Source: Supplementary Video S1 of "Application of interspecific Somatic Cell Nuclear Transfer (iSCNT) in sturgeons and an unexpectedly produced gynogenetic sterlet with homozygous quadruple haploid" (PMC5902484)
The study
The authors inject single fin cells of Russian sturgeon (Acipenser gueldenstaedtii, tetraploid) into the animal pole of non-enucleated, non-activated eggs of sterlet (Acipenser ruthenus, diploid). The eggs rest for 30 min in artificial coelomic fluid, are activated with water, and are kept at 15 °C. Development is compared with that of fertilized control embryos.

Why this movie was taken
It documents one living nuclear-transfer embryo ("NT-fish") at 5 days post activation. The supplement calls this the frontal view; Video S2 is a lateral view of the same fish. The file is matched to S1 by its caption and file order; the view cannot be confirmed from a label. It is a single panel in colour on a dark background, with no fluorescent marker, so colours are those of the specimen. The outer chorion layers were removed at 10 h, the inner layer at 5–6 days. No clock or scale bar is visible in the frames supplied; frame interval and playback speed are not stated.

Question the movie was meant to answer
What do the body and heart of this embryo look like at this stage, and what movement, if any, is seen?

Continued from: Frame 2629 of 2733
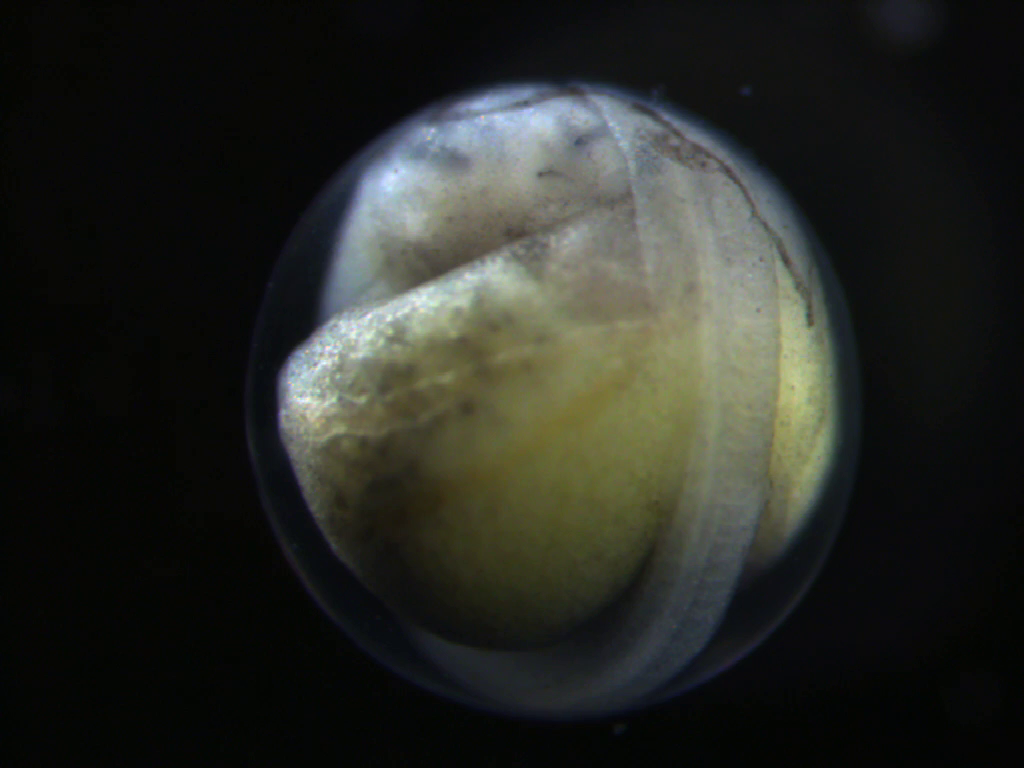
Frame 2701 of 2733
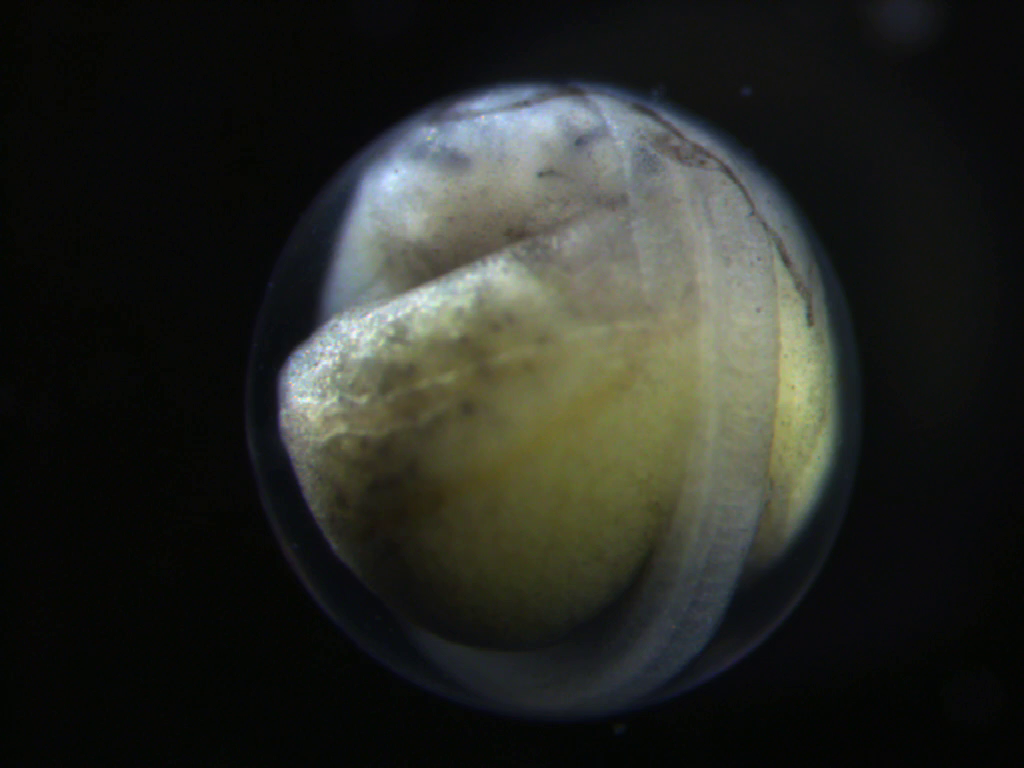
The heart completes another paling and refilling, and space opens and closes around it as it does so. Its yolk-side chamber is pinkish at frame 2629, nearly even grey at 2641 and 2653, pinkish beneath a pale, arched lobe from 2665 to 2689, and pale again by 2701. Head pigment stays sharp throughout, so focus cannot explain the full alternation.

A darker gap between the lobe and the bright yolk shoulder accompanies the tinted phase and is lost in the pale one. It is probably pericardial space, exposed as the head-side part of the tube tightens while the yolk-side part fills. When the tint fades, that space may be taken up by a swelling segment nearer the arterial end, so blood may be shifting within the heart rather than simply leaving it. A swinging tube could look similar, and neither flow direction nor rate can be read.

The trunk myotomes remain still, leaving the heart the only muscle convincingly active.

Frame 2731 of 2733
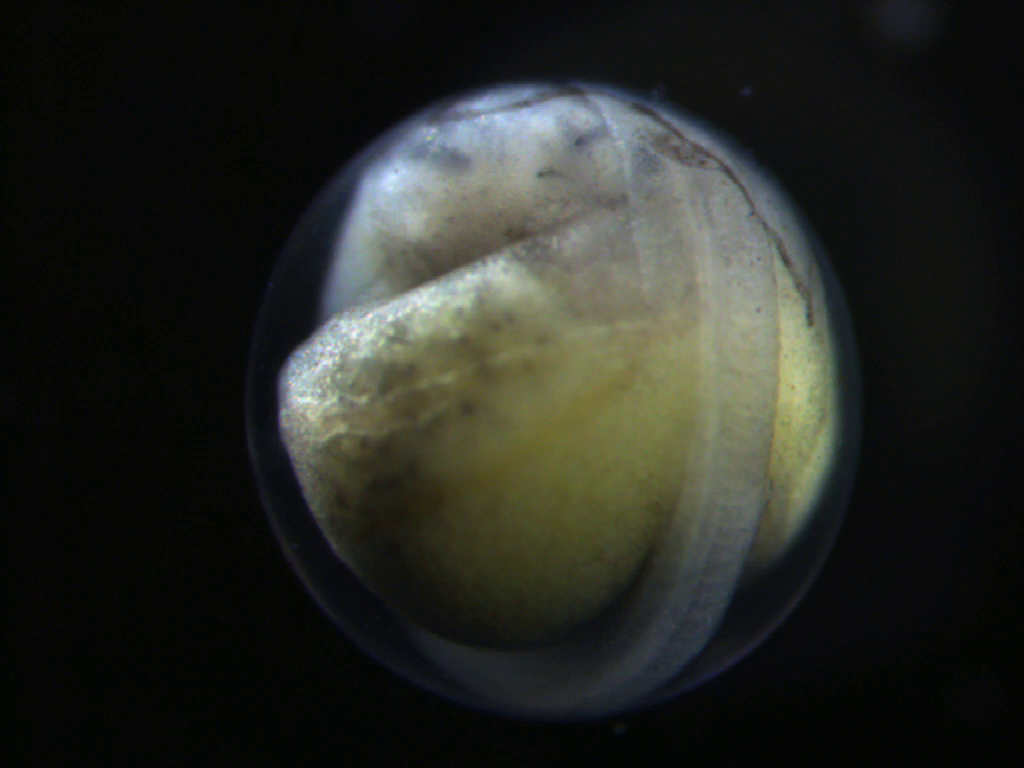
The heart cannot be judged over this last stretch: its chamber keeps the same weak tint and faint internal shading from frame 2701 to 2731, and the head, yolk and myotomes also match exactly, because one final view is repeated. Every earlier view was repeated for about as long, and the chamber always changed at the next one. There is therefore no sign of arrest or pause.

Across the movie, this nuclear-transfer embryo has a segmented trunk, a tail reaching across the heart, and a heart that contracts and recovers at even intervals, through about 31 apparent cycles in 83 recorded views. Working cardiac muscle with a steady pacemaker therefore formed by day 5. The true rate may be higher than the apparent one, because beats could fit between views. Effective circulation is unproven because no blood cells can be followed. The trunk muscle holds its position from view to view apart from displacements that come with refocusing; brief twitches between views would be missed, so its ability to contract is untested. With the egg nucleus left in place, a beating heart cannot show which genome supports it.

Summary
By day 5 this nuclear-transfer embryo has a pigmented head, a mass of yolk cells, and a segmented trunk whose tail fin fold lies across the heart. In sterlet the yolk cells are extraembryonic and nourish the embryo without building the gut (PMC11169612). Its heart, between head and yolk, first changes shape by frame 34, then gains and loses a tinted, arched compartment against the yolk at strikingly even intervals. The file holds 83 distinct views, each repeated for about 33 frames, and the chamber completes three apparent cycles in every eight views, about 31 in all. The likely cause is heart muscle contracting and relaxing as blood moves in and out, although wall thickening or a swinging tube could contribute. Such evenness points to a steady pacemaker, which embryonic heart muscle generally has of its own. A pale lobe near the head fold brightens together with the tinted compartment, while a dark gap beside it deepens. The trunk muscle gives no convincing twitch; the shifts near 595 to 661, 1483 and 2437 came with refocusing, with the head displaced differently from the tail. The stillness from 2701 to 2731 is a repeated view, not an arrest.

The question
The movie answers this partly. Body form is clear: the embryo is elongated and coiled in its envelope, with head, yolk mass, tail and myotome blocks, best seen at frames 577, 1387 and 2731. The heart's position and movement are convincing, because it fills and pales while the overlying fin-fold edge and head pigment stay visible (694 to 859, 1716 to 1957, 2629 to 2701), and the lateral view in Video S2 pulses just as regularly in front of the yolk. Its rhythm is regular. Its rate in beats per minute is not known, because the time between views is not given and a faster beat could be hidden between them. Chambers, flow direction and effective circulation cannot be read. The supplement calls the heart swelled, but the tail covers it here and no control allows its size to be compared. No clear trunk movement is seen. Without a control embryo or genotype, the movie shows neither normality nor a donor-genome contribution.

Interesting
First, the trunk shows no bend while the heart beats. The myotomes may be resting, may twitch too briefly to be caught between views, or may lack nerve or muscle function. That no lasting bend occurs is fairly certain; its cause is unknown. Touch tests and continuous recordings beside fertilized controls, then direct muscle stimulation, would separate these.

Second, the pacemaker is steady: one frequency accounts for about 95% of the chamber's change in tint, across all refocusing. The regularity is certain, but the true rate is not, and sparse sampling could even reverse the apparent order of events within a beat. The pale lobe peaks with the yolk-side tint, so it is one phase of the beat and does not by itself show successive segments filling. Tissue just under the head fold changes somewhat out of step and may be another segment. High-speed or calcium imaging of the heart would settle both rate and sequence.

Third, a warm streak crosses the yolk toward the heart, clear at 595, 2431 and 2731, and shows no measurable pulse as the chamber fills and pales. It could be a vein with steady flow returning blood from the yolk, but a furrow or pigment is equally possible. Tracking blood cells at higher magnification, or haemoglobin staining, would decide.

